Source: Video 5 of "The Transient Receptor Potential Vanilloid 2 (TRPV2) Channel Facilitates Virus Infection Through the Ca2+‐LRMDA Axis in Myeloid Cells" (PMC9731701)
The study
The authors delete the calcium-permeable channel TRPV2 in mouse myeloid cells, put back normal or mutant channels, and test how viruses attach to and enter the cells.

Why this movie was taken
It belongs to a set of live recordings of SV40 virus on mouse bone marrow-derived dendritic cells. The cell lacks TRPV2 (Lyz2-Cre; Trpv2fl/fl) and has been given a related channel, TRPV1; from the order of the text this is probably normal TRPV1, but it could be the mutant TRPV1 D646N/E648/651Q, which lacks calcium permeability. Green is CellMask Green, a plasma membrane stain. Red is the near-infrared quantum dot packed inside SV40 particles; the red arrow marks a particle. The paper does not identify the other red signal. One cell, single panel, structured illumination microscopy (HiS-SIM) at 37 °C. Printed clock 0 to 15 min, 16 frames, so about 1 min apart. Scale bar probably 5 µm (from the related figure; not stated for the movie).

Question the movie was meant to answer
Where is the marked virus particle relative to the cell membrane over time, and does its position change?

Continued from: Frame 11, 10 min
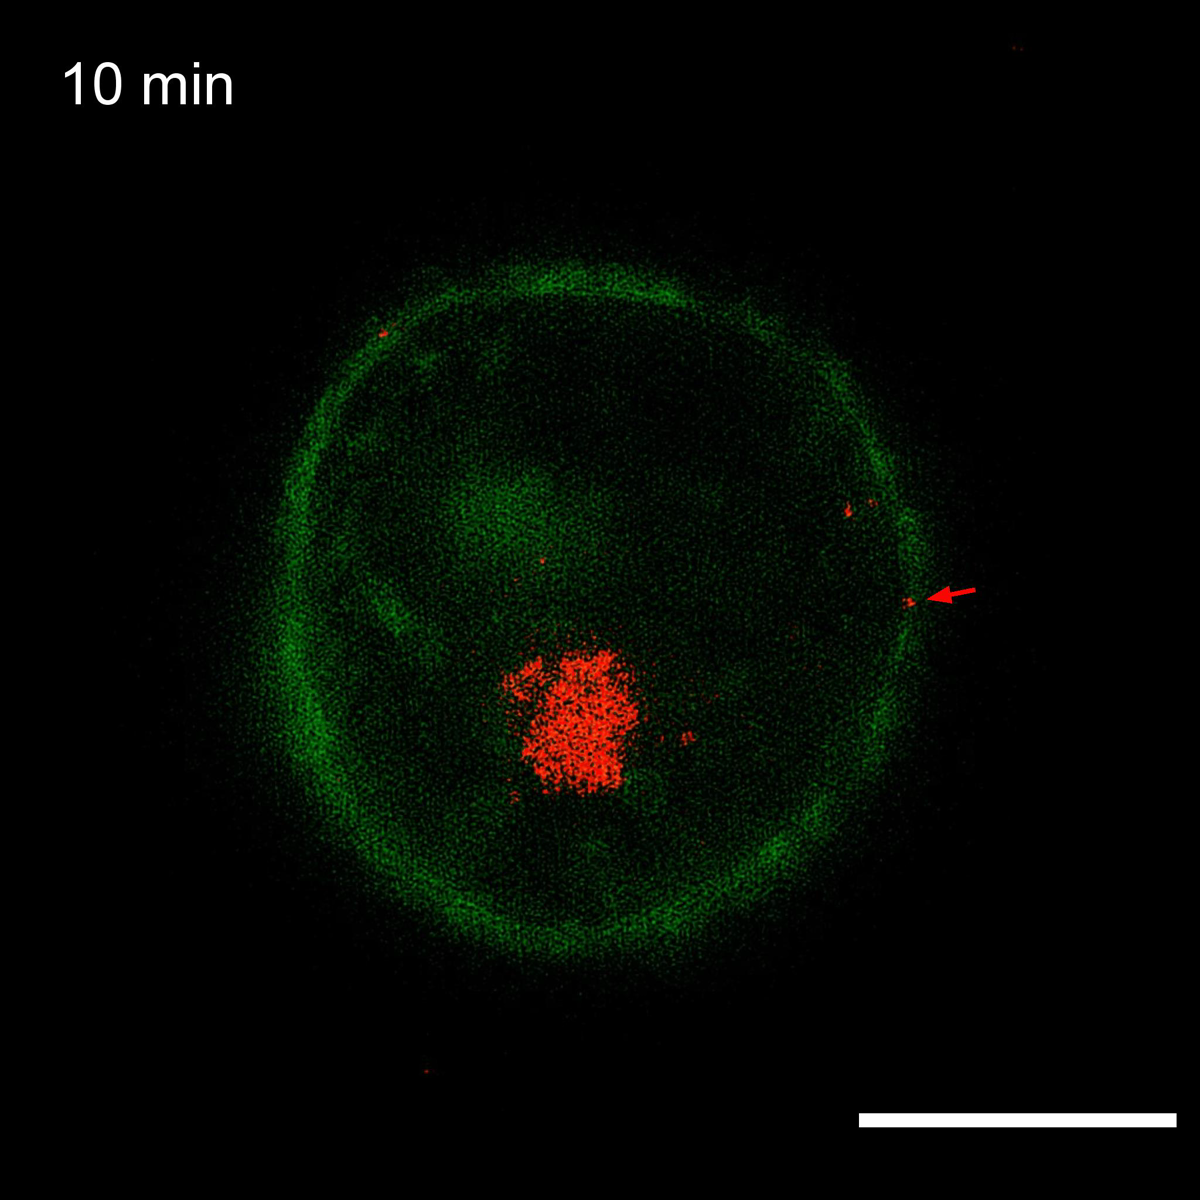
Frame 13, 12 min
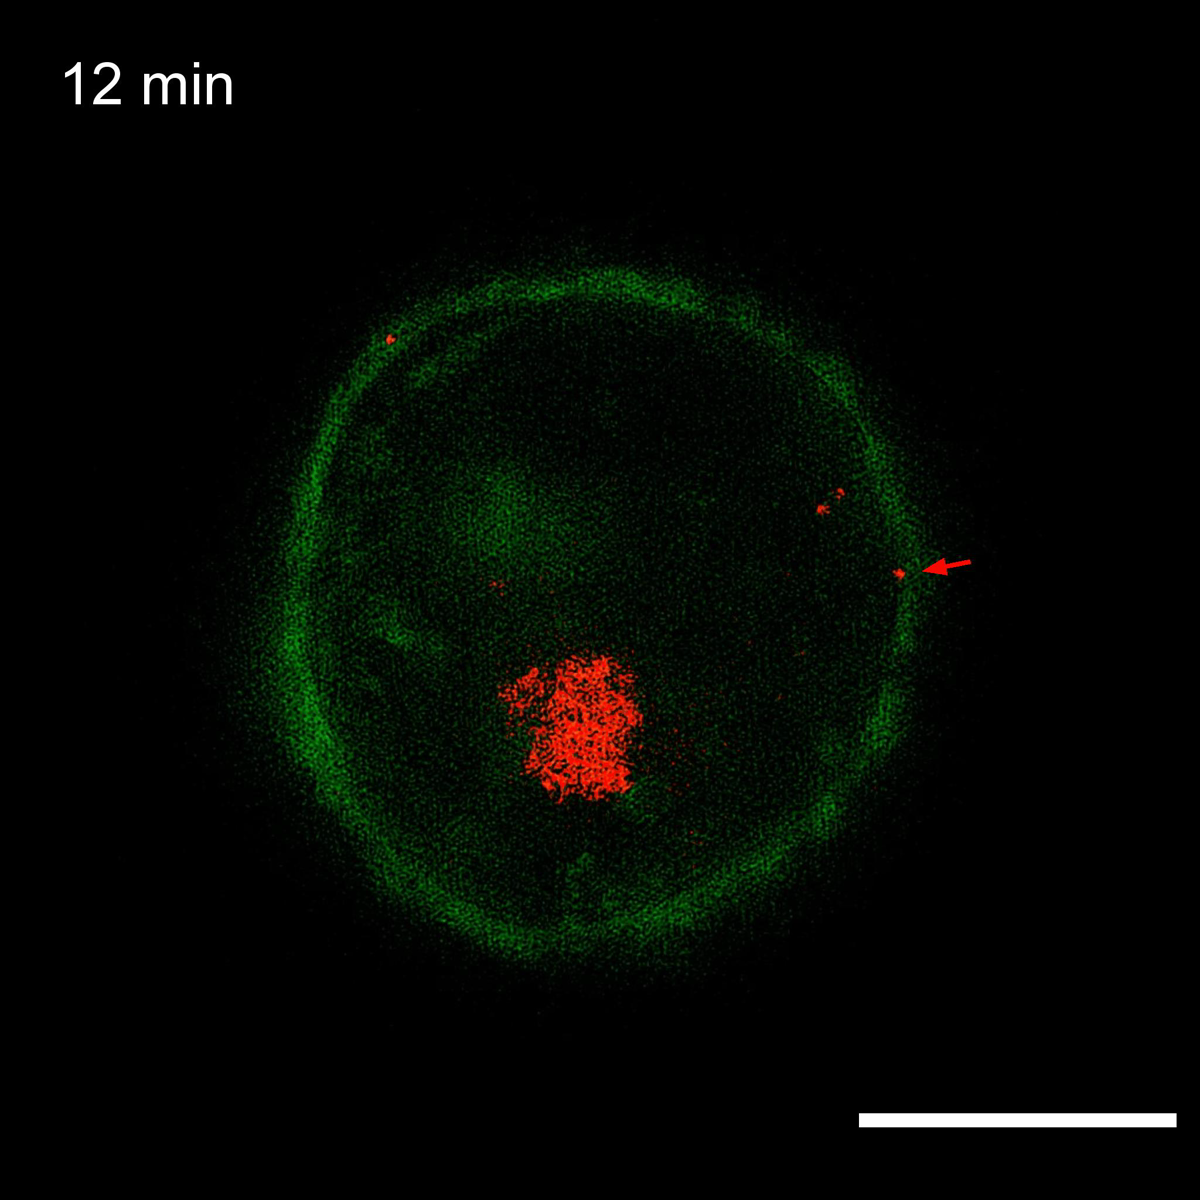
The marked SV40 particle is still at the dendritic cell's edge at 12 min, but it is more mobile than before and has reversed its earlier slide. It moves about 0.2 µm back along the membrane by 11 min, then by 12 min another 0.3 µm along it and about 0.2 µm inward. The deep mass drifts slightly the other way along the edge, so the slide is probably the particle's own motion, as in a receptor-bound virus that is confined but not fixed. It now sits on the inner side of the CellMask band, about 0.2 µm inside its centre. That could be the start of uptake, but the offset is near the band's blur, and the nearby membrane also draws in by about 0.1 µm, so entry is not shown. The particle on the opposite side again follows its inward-moving membrane.

The separate internal pair goes inward again, its brighter spot by about 0.4 µm, and it rotates while staying roughly 0.4 µm apart. This strengthens the case for linked cargo. The back-and-forth motion fits opposing motors or jostling by the cytoplasm, but one-minute sampling cannot distinguish them.

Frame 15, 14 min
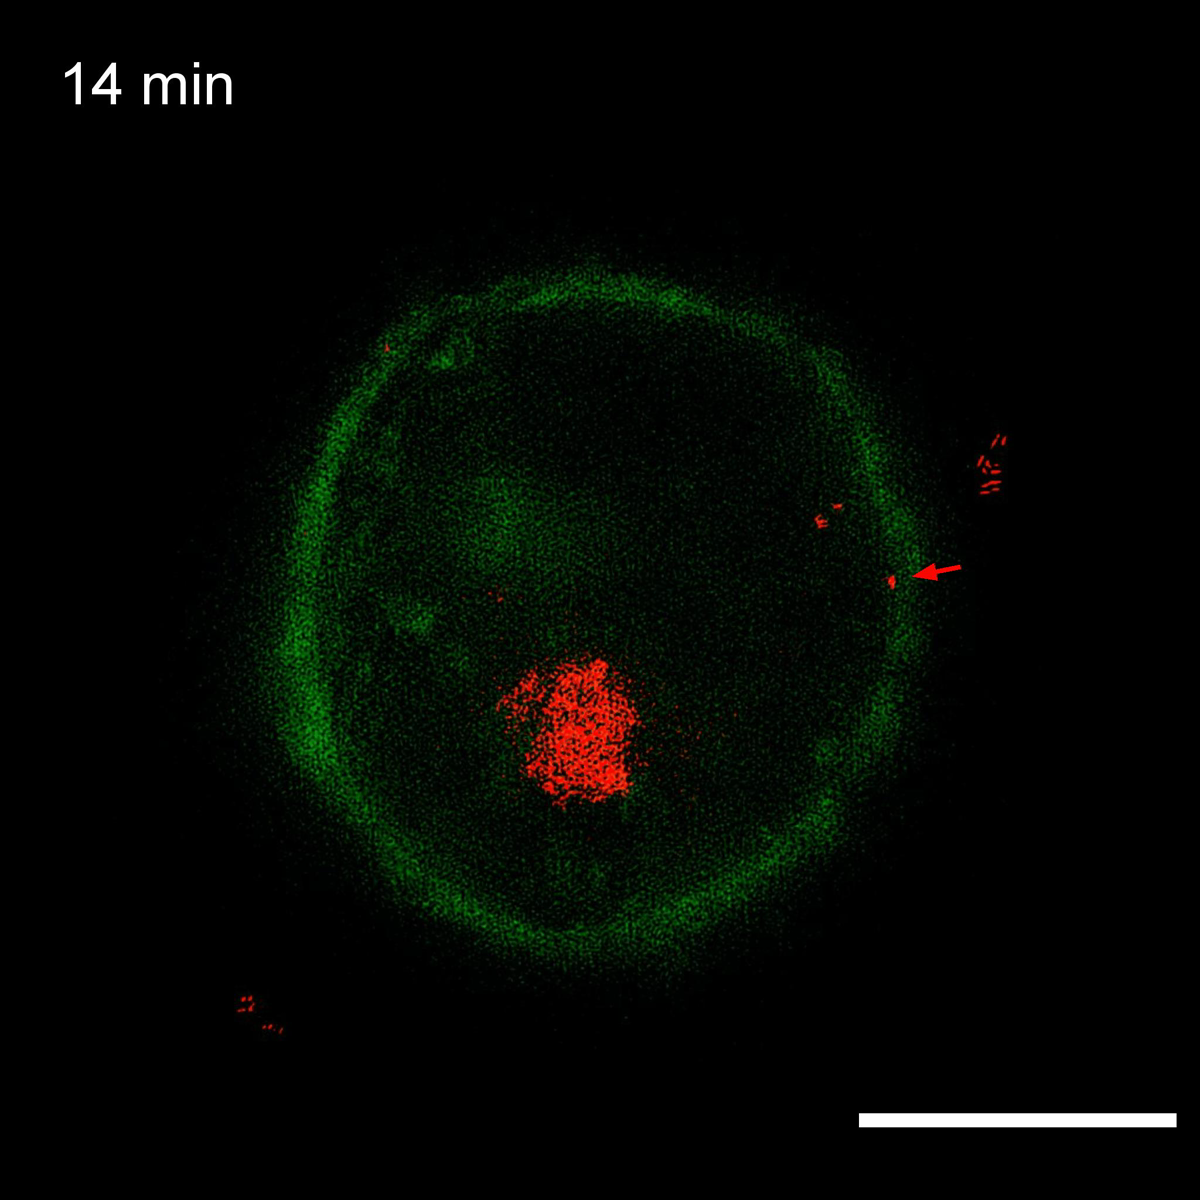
The marked SV40 particle stays at the inner margin of the dendritic cell's membrane band and may lie slightly deeper by 14 min. It shifts less than 0.1 µm inward by 13 min, then about 0.15 µm, mostly along the membrane. The deep mass moves about 0.1 µm in that second minute, so part of the step is shared drift. The position now seen in three successive frames suits a virus in a shallow pit or a vesicle just beneath the surface, but one still bound outside to a tilted membrane could look the same. No clear separation from the membrane, and so no entry, is shown.

The opposite particle dims but again follows the membrane as that flank flattens, probably through cortical remodelling. A CellMask-stained body beneath it sharpens, perhaps an endosome or fold; no virus signal is resolved in it.

The internal pair makes no further inward progress. Its companion nearly vanishes at 13 min and returns at about the same spacing, which suits blinking or defocus rather than separation.

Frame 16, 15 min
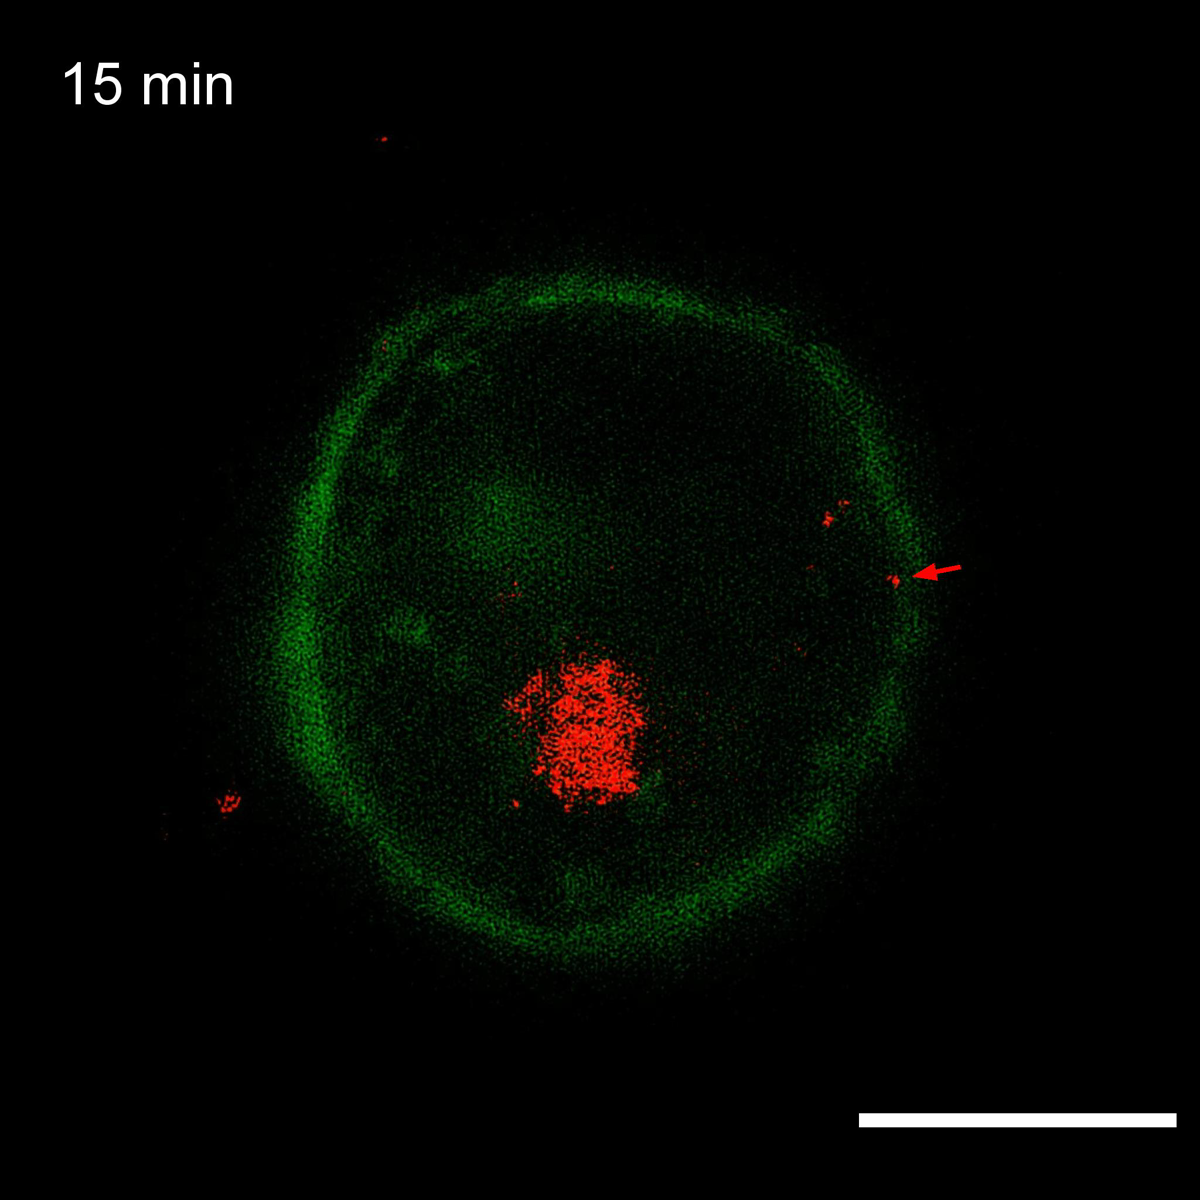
The marked SV40 particle ends the recording still at the inner margin of the dendritic cell's CellMask band, with no clear separation from it. It shifts only about 0.05 µm, slightly outward, while the deep mass and the internal pair each move about 0.1 µm the same way, so shared drift could explain this step. The slight deepening suggested earlier does not continue. Over 15 min the particle has slid back and forth along the edge and has also crossed about 0.3 µm of the band, from at or just outside its centre to its inner margin. The membrane band broadens beside the particle over the same time, so a tilted membrane or focal change could produce much of that offset. A tethered, laterally mobile virus, a shallow pit and a vesicle just beneath the surface all remain possible, but no transport away from the membrane is seen.

The opposite particle remains faintly detectable at its membrane, and the internal pair keeps its spacing, as linked cargo would. A spot brightens beside the deep mass, but without a traceable path it is not evidence of a delivered virus.

If the channel is normal TRPV1, this persistence would suggest that TRPV1 does not readily replace TRPV2 in entry, but one cell without a control cannot show that.

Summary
SV40 must bind the dendritic cell's surface and be wrapped in membrane before vesicles can carry it inward. In other cells, GM1 ganglioside binds it and the membrane deforms beneath it (PMC3828148). This cell lacks TRPV2 and carries TRPV1, and the marked particle, reported by its quantum dot, stayed at the CellMask-stained edge for all 15 min. It overlapped the membrane's centre until about 11 min, dimming reversibly at about 5–8 min, probably by blinking or defocus. From 12 to 15 min it lay at the membrane's inner margin without clearly separating. It also wandered back and forth along the edge, as a tethered but mobile virus would. The opposite particle followed its membrane as that flank drew in, and faded late. A separate signal just inside the cell, faint and intermittent at first, brightened sharply at 6 min, showed a companion at 7 min, and the pair moved back and forth without sustained inward travel. The large deep mass kept its form but moved about 0.65 µm overall.

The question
The movie answers this partly. The marked particle remains in contact with the membrane in every frame and does change position. Along the membrane it slides one way until 10 min, partly with whole-cell drift, then returns by about 0.5 µm by 12 min. Across the membrane it shifts inward by about 0.3 µm: at 0, 4 and 8 min it lies within about 0.1 µm of the CellMask band's centre, and at 12 and 15 min it sits 0.2–0.3 µm inside it. That offset is comparable to the band's blur, and the band broadens there late, so a surface virus, a shallow pit and a vesicle just beneath the membrane remain possible. No transport deep into the cell is seen. Whether TRPV1 fails to restore entry cannot be judged from one cell without controls.

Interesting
1. Linked internal spots (7–15 min): the pair stays about 0.3–0.4 µm apart while moving and rotating. It may be cargo in one compartment or two tethered vesicles. Two faint spots of similar spacing lay nearby at 3 min, so the pair may have been inside before it brightened. Linkage is moderately likely; viral identity is uncertain. Faster volumetric imaging with capsid and endosome labels, with and without nocodazole, would test it.

2. Uneven contraction (mostly 8–14 min): the cell's profile ends about 6% shorter and 4% narrower, with the largest step, about 0.5 µm, between 8 and 10 min. The flank bearing the opposite particle draws in most, while the edge beside the marked particle barely shifts, so uniform stage drift cannot explain it. The deep mass moves the same way as that flank, but about half of its path is done by 6 min, before most of the contraction. Cortical contraction could be responsible, but focal change or light stress could too; confidence is low. Volumetric imaging with an actin reporter, calcium imaging and lower light would help.

3. Deep mass (0–15 min): this body, about 2 µm across, keeps its side lobe. Large or clustered near-infrared bodies also occur in two companion recordings, so it is not peculiar to this cell. Its persistence is clear, but it could be clustered endosomes, a reporter or autofluorescence. Virus-free and channel-free controls, spectral imaging and LAMP1 labelling would distinguish these.

